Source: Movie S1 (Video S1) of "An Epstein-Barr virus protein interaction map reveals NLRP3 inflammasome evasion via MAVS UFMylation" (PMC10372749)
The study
The authors map which host and viral proteins Epstein-Barr virus (EBV) proteins bind during viral replication (the lytic cycle), then study how one viral protein, BILF1, affects MAVS, an antiviral signalling protein of the mitochondrial outer membrane.

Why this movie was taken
To follow MAVS in living cells after EBV is reactivated. The cells are AGSiZ, an EBV-positive human gastric carcinoma line in which doxycycline induces the lytic cycle. Green: MAVS tagged with EGFP at its N terminus. Blue: mito-BFP, a blue fluorescent protein targeted to mitochondria. Red: SiR-lysosome, a live dye for active lysosomes. The three channels are overlaid in a single panel. Confocal imaging (Zeiss LSM 800) began about 200 min after induction, with one image every 10 s for 15 min; the file may show only part of this and appears to repeat frames. No clock or scale bar is visible in the frames seen.

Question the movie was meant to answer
After lytic induction, where is the MAVS signal relative to mitochondria and lysosomes, and does this change over time?

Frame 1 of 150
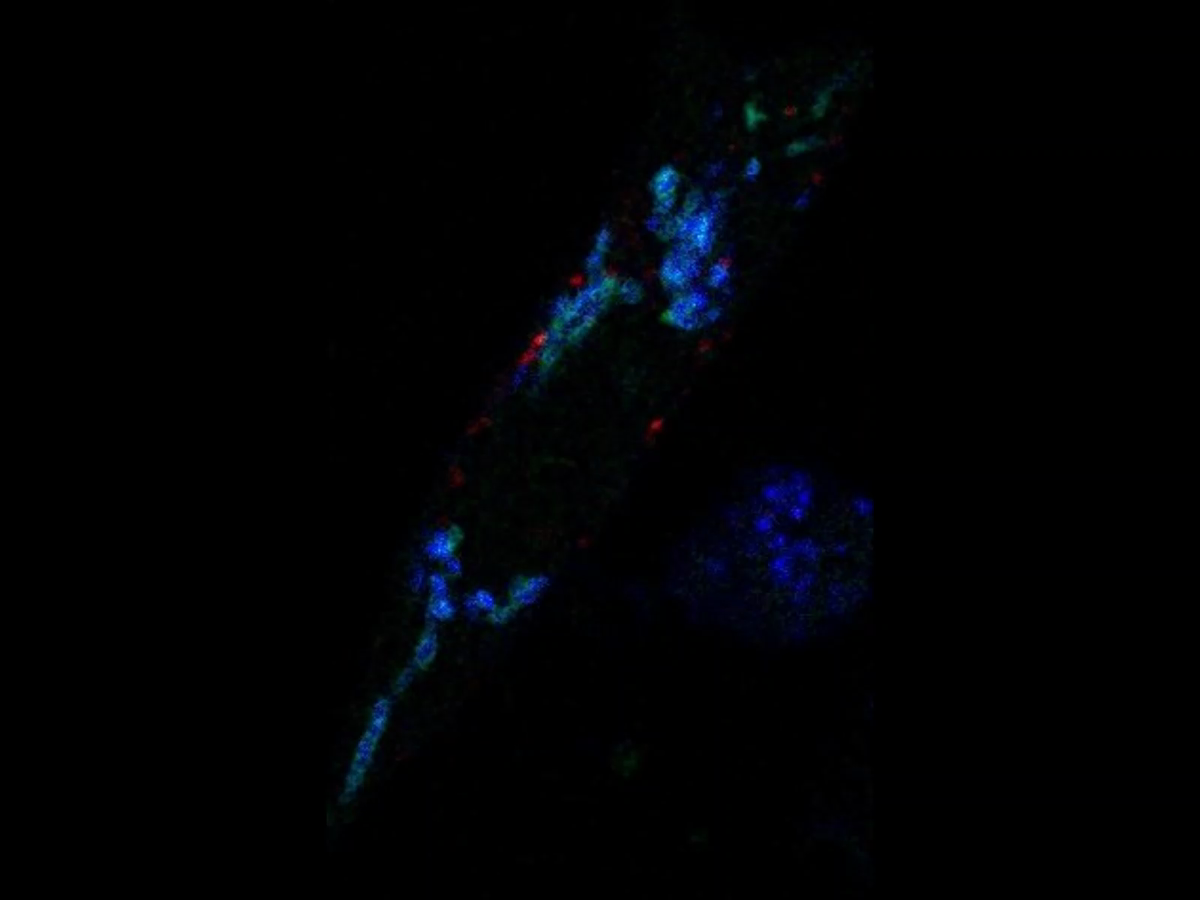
MAVS is the adaptor through which the cytosolic RNA sensors RIG-I and MDA5 trigger interferon production. A C-terminal tail anchors it mainly in the mitochondrial outer membrane, with some on peroxisomes and mitochondria-associated ER in other cells (PMC5850363), leaving its signalling domain, and here the N-terminal EGFP, facing the cytosol. mito-BFP marks the organelle itself, and SiR-lysosome, a dye that binds active cathepsin D (PMC7757114), marks degradative lysosomes. A virus could blunt this pathway by removing MAVS, through whole-mitochondrion autophagy, small vesicles shed from mitochondria, or proteasomal degradation; the movie asks whether MAVS leaves mitochondria or meets lysosomes after lytic induction.

At this point, most MAVS is still on mitochondria. In the elongated cell, it coincides with mito-BFP in thick clusters at both ends of a mitochondria-poor central region, probably the nucleus, and along a thread entering the tapered process. The match is not perfect: a small knob on one cluster and several short bodies toward the opposite end are rich in MAVS but weak in mito-BFP, which could mean separated membrane, peroxisomes or just uneven marker loading. Lysosomes are scattered puncta, the brightest along the cell margin against a mitochondrial mass, with little MAVS overlap. The neighbouring cell has mito-BFP but almost no MAVS signal, probably from low expression of the tagged protein. No lytic marker is shown, so each cell's viral state is unknown.

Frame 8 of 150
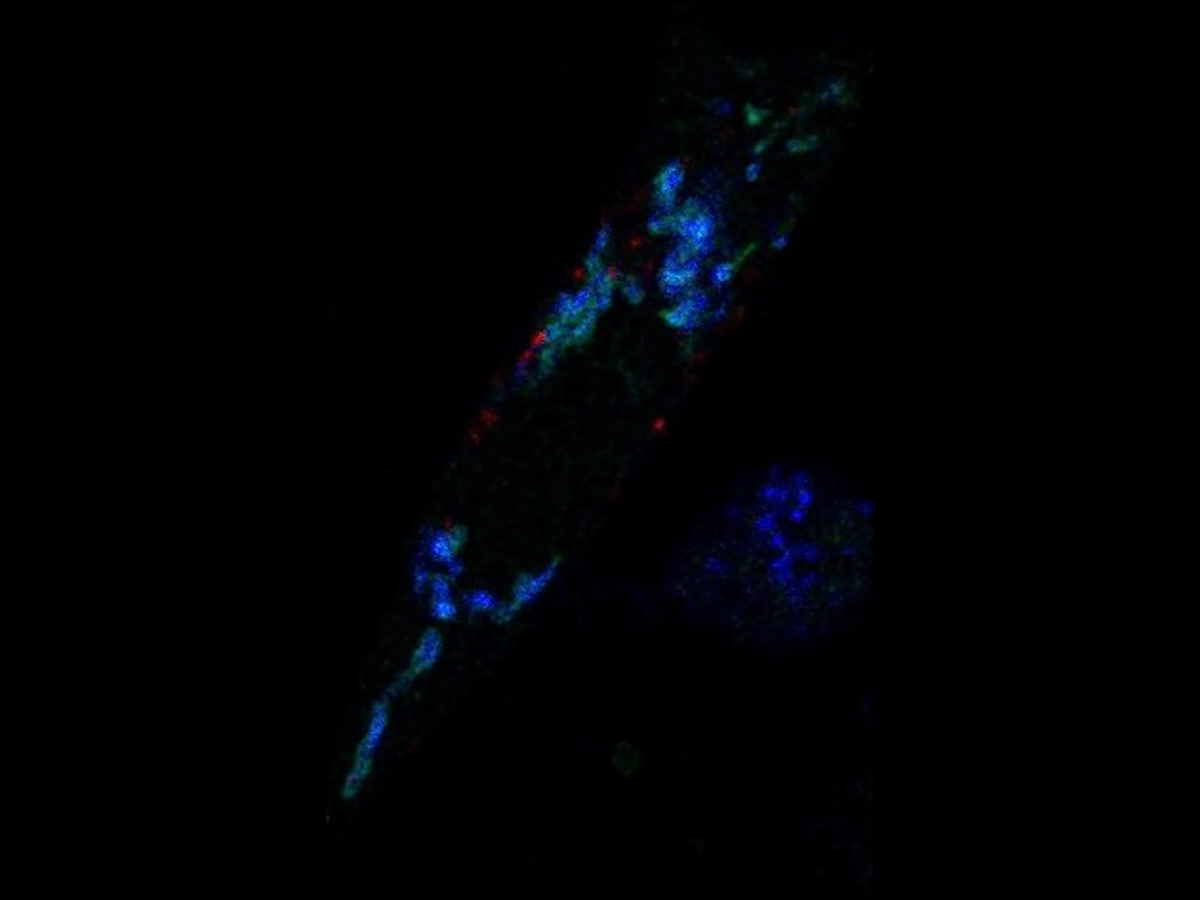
Mitochondria in the elongated cell are being remodelled, and MAVS now marks a thin tubule that mito-BFP barely fills. The tubule projects from a rounded mitochondrion at the edge of the large cluster toward the cell margin. It may be outer membrane drawn out along a microtubule, as kinesin motors do in other cells. If mito-BFP is in the matrix, as such probes usually are, so narrow a tube would hold little of it while keeping surface MAVS. The tubule could also have drifted into the focal plane, and fast motion between channel scans could exaggerate the mismatch.

Elsewhere, a mitochondrion beside the presumed nucleus has stretched to a point, and the thread in the tapered process now looks separated from its cluster, through fission or a link leaving focus. Lysosomes have shifted, but none clearly sits on the tubule, so this is not evidence of MAVS delivery. Most MAVS remains mitochondrial.

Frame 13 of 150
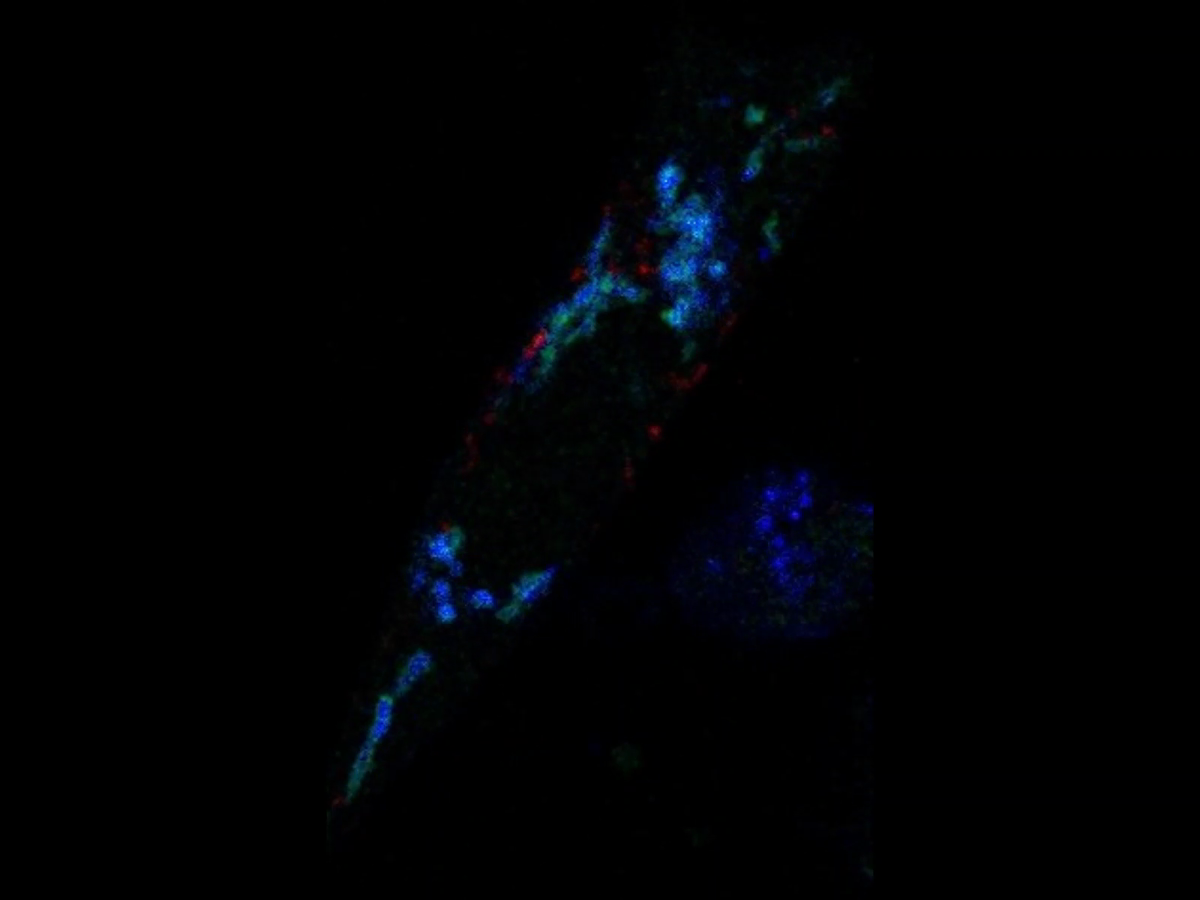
The MAVS-rich tubule has not persisted: its rounded parent mitochondrion remains at the cluster edge without it, while a curved, MAVS-rich, mito-BFP-poor body now lies nearer the cell margin, beside a mito-BFP spot. The tubule may have pinched off and moved outward, but retraction plus an unrelated body drifting into focus fits equally well, as the break itself was not seen.

Mitochondria keep rearranging. Along one side of the presumed nucleus, the compact mass has opened into branching strands with MAVS-rich patches, and a formerly separate-looking body now appears joined to it, through fusion or close apposition. In the opposite cluster, several mitochondria look more separate and rounded.

Lysosomes are also moving: some now sit beside a MAVS-rich strand at the far end of the cell, and one lies at the tip of the thread in the tapered process. These are contacts at most, since the lysosomal and MAVS signals stay largely side by side, with no clear sign of uptake.

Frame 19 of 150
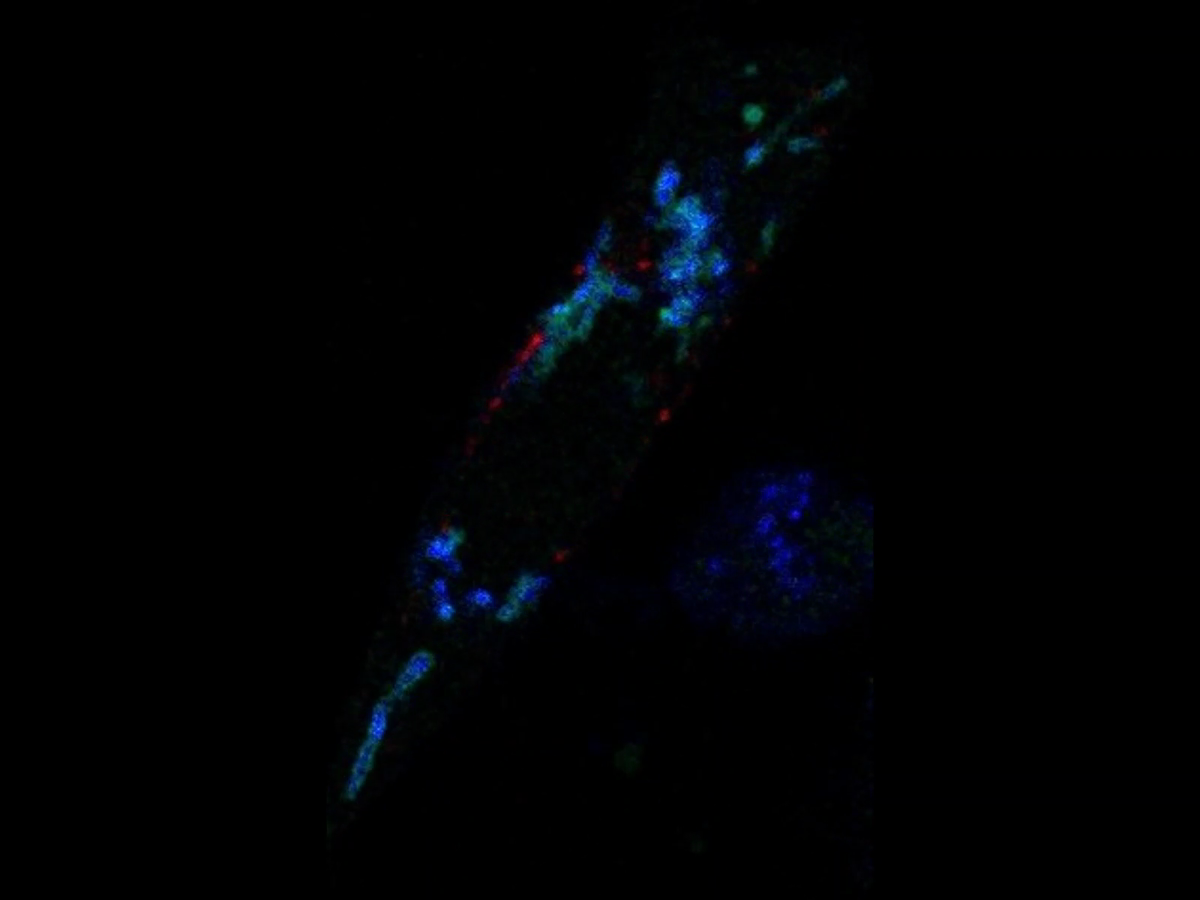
MAVS-rich, mito-BFP-poor membrane now looks more like a real compartment than a timing mismatch between channels. The compact body near the far end of the cell has stayed almost in place and rounded up, with about twice the MAVS-to-mito-BFP ratio of typical mitochondria in this cell, and a smaller, fainter MAVS spot lies just beyond it. It could be a mitochondrion-derived vesicle, a rounded fragment low in matrix marker, or a peroxisome, which also carries MAVS in other cells (PMC5850363); no budding was seen, and no lysosome touches it. The curved body near the margin has straightened and lost its mito-BFP neighbour, which may have moved or left focus.

Below the large cluster, short MAVS-rich extensions reach toward the presumed nucleus, again poor in mito-BFP. In the tapered process, MAVS lines the edges of the mito-BFP thread, as expected for outer membrane around matrix.

Lysosomes are the more mobile organelle here: the one at the thread's tip is gone, another now lies near a mitochondrion across the cell, and several line up along the margin beside the branching strands. They still do not clearly overlap MAVS.

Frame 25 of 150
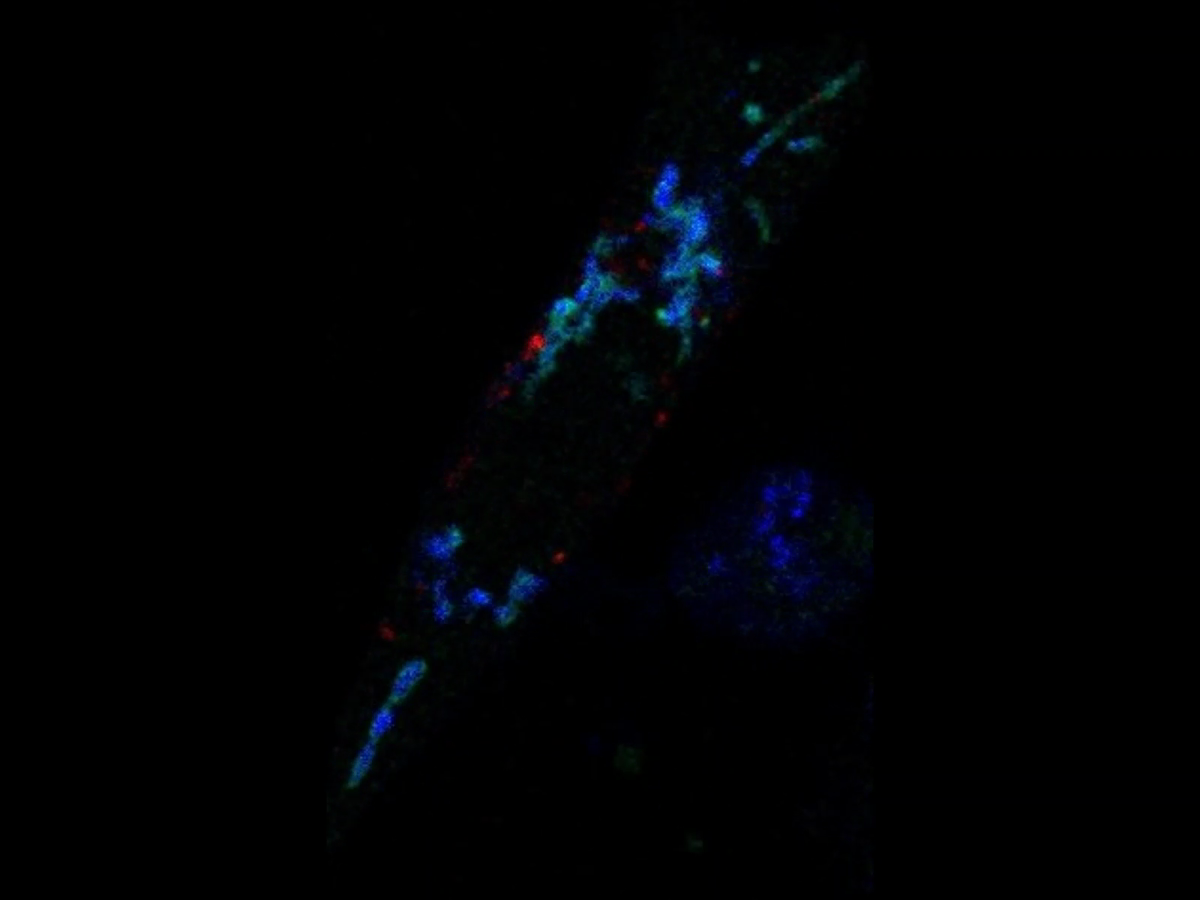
Mitochondria are dividing their contents unevenly along their length. In the tapered process, the thread is now clearly beaded: the narrow neck near its inner part is still there, and a second, shallower dip in mito-BFP has formed toward the tip, leaving about three swellings while MAVS still outlines the whole chain. This suggests that the matrix is constricted within continuous outer membrane, perhaps ahead of fission or as reversible pearling, but no break is visible. The large cluster has loosened into strands, and the mass beside the presumed nucleus now encloses a small gap. mito-BFP is dimming in both cells, so a slow focal drift may contribute to the thinner look. Toward the far margin, a MAVS-rich strand looks longer and more continuous, with mito-BFP concentrated at its inner end and a lysosome still touching it midway.

The first candidate for MAVS–lysosome overlap is a tiny spot below the large cluster, where both signals seem to mix. It could be a MAVS-bearing fragment meeting a lysosome, or two neighbours blurred together; one spot does not show delivery. The rounded MAVS-rich body persists without a lysosome, and most MAVS remains mitochondrial.

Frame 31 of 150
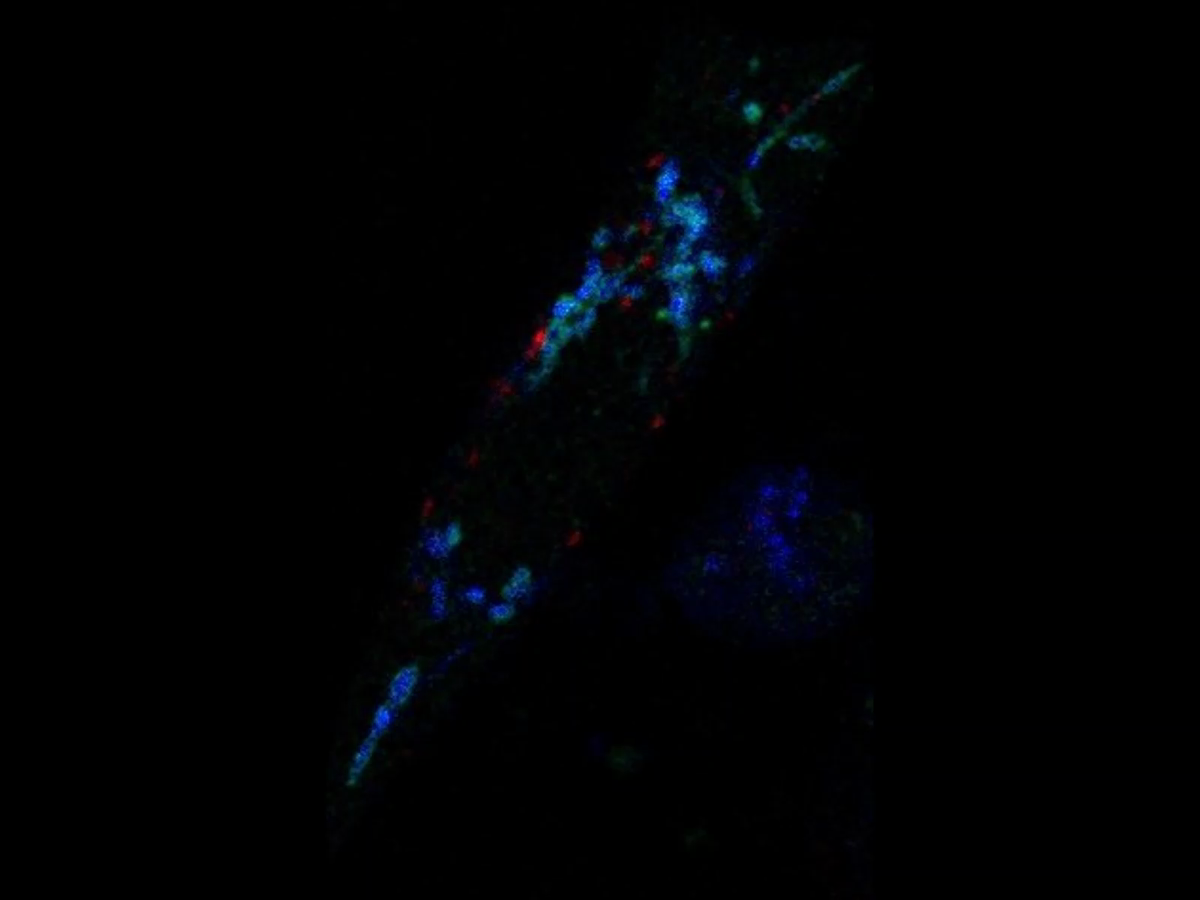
The candidate MAVS–lysosome overlap has not held up: the tiny spot below the large cluster stays in place and bright, but now shows almost only MAVS, with a lysosome a short distance away. A brief contact, or two neighbours blurred together, explains this better than delivery, since a MAVS-bearing fragment taken into a lysosome should stay with it. The rounded MAVS-rich body also persists without a lysosome.

Lysosomes have become more conspicuous in the space between the large cluster and the mass beside the presumed nucleus, where a faint MAVS-rich, mito-BFP-poor strand now spans part of the gap. They may be moving along shared microtubules or entering focus, and their signals remain largely separate from MAVS.

In the tapered process, the thread remains unbroken and its inner neck has partly filled with mito-BFP, while the shallower dip toward the tip persists, favouring reversible pearling over imminent fission. In the opposite cluster, two previously touching mitochondria look more distinct, through division or simple separation. The curved MAVS-rich body now approaches the far strand's inner end, without clear fusion.

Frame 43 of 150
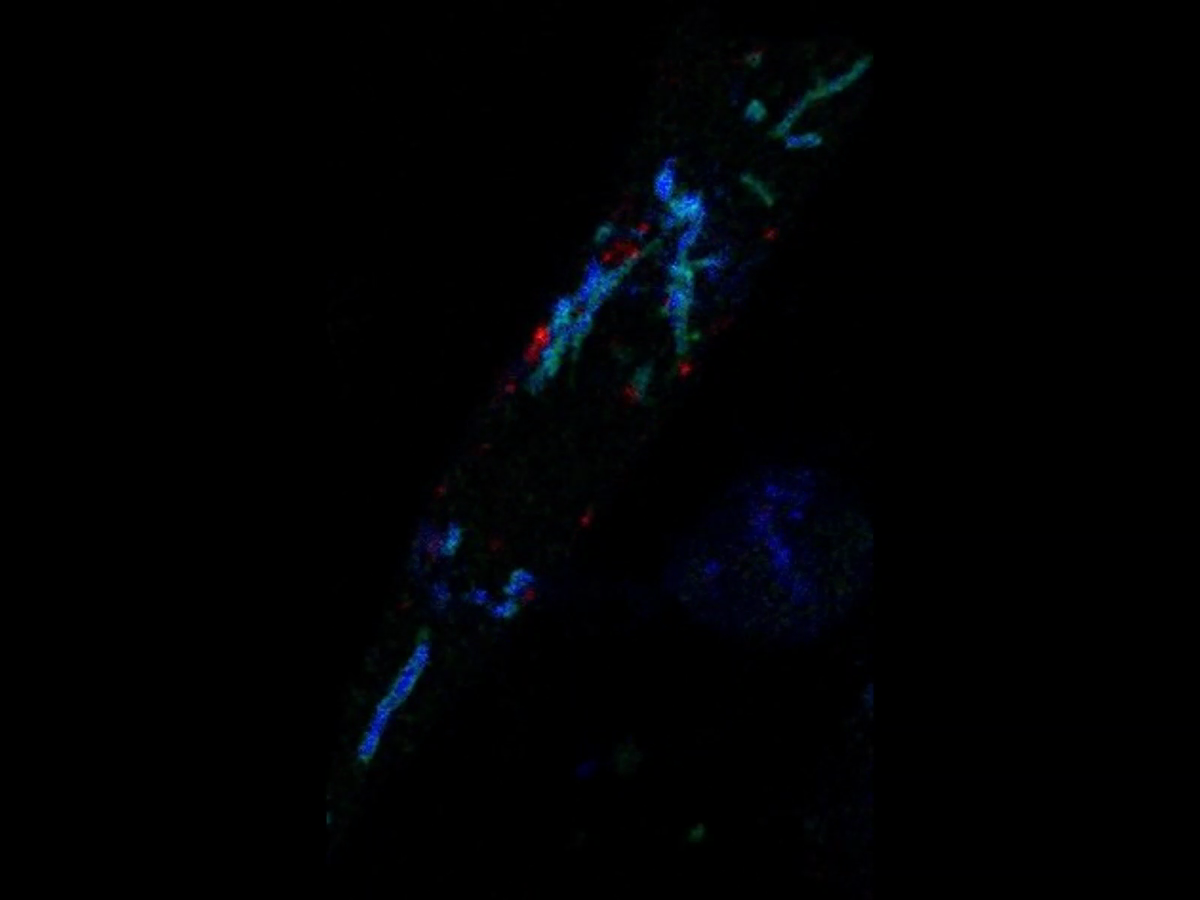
Mitochondria look less compact and more stretched, though part of this may be the view: mito-BFP has been fading slowly in both cells, as a gradual focal drift would cause. In the tapered process, the outer dip has gone and the inner neck has largely filled, leaving a nearly even rod without any break, which fits reversible pearling better than fission. The large cluster has thinned into a long strand with a side branch, and a body that had looked separate now joins that branch. In the opposite cluster, the two mitochondria that had moved apart touch again, so simple separation explains them better than division.

The faint MAVS-rich strand across the gap lengthened toward the large cluster, then ended just short of it. Lysosomes have gathered along it, probably on shared tracks, but mostly lie beside it. The rounded MAVS-rich body and the short body by the far strand now show clearer mito-BFP, which weakens the earlier idea that they are matrix-poor compartments. The tiny MAVS spot below the large cluster persists, with a bright lysosome just beyond it but not on it.

A new overlap candidate is the small MAVS spot beyond the rounded body, which now carries lysosome signal. It could be a contact or an early delivery; only persistence would help decide.

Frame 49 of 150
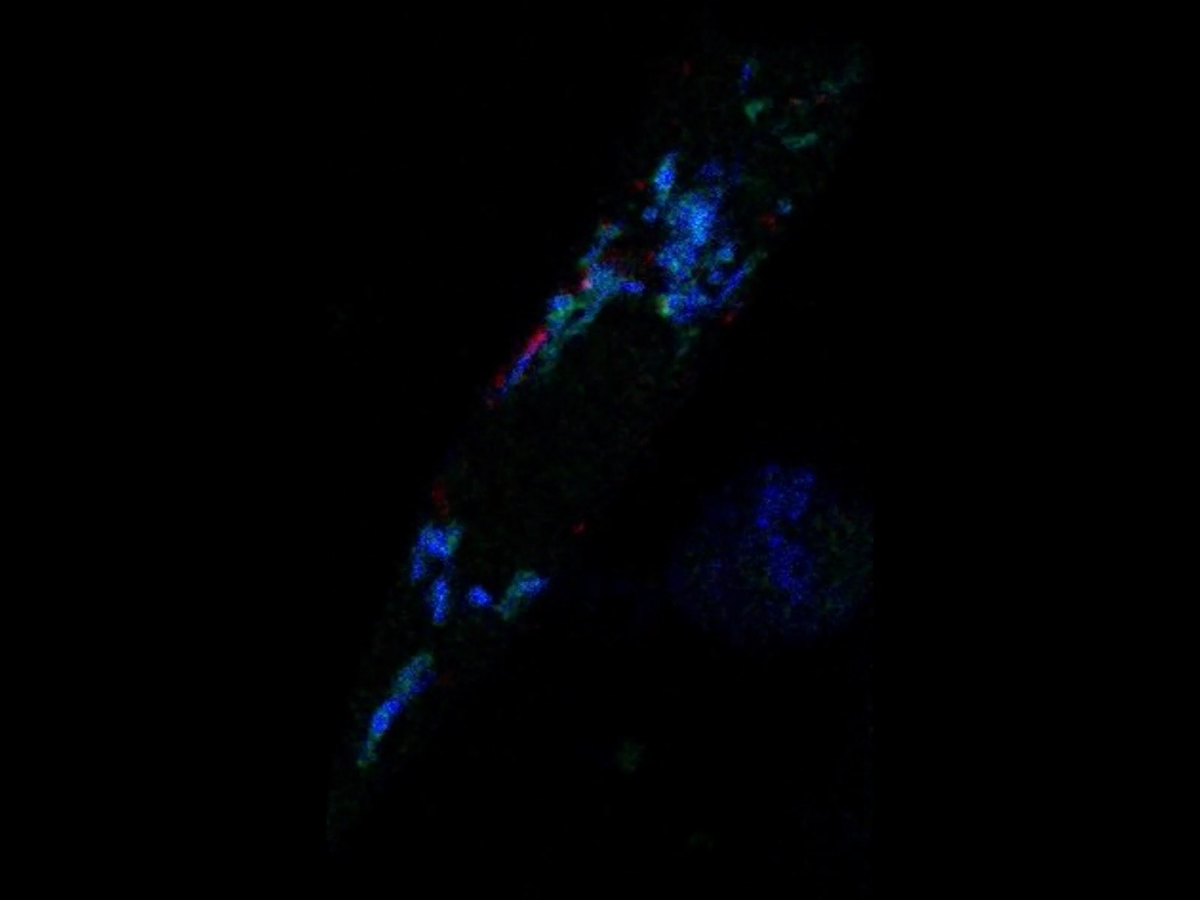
The scene changes too widely at once to be organelle movement alone. The large cluster broadens from a strand into a crowded mass with small rounded bodies around it, the far strand nearly disappears, and mito-BFP, which had been fading in both cells, recovers in both together. A focal shift, perhaps correcting earlier drift, probably exposes a different layer of mitochondria, so neither fragmentation nor loss of MAVS can be inferred.

Lysosomes now appear closer to mitochondria, but they do so in the same step as the focal shift. Along the cell margin, an elongated lysosomal signal overlaps a mito-BFP strand that carries little MAVS, while MAVS lies on the strand beside it. Lysosomes had lain at this margin since the start; what is new is the mitochondrion seen beneath them. This could be close contact, stacking in depth or early mitophagy. Two small spots appear to mix MAVS with lysosome signal: one on the branching mass, and one on the MAVS-rich knob at the large cluster's lower edge, which was there before without clear lysosome signal.

The overlap candidate beyond the rounded body is no longer recognisable. That body and its short neighbour again look poor in mito-BFP, so their matrix content remains unresolved.

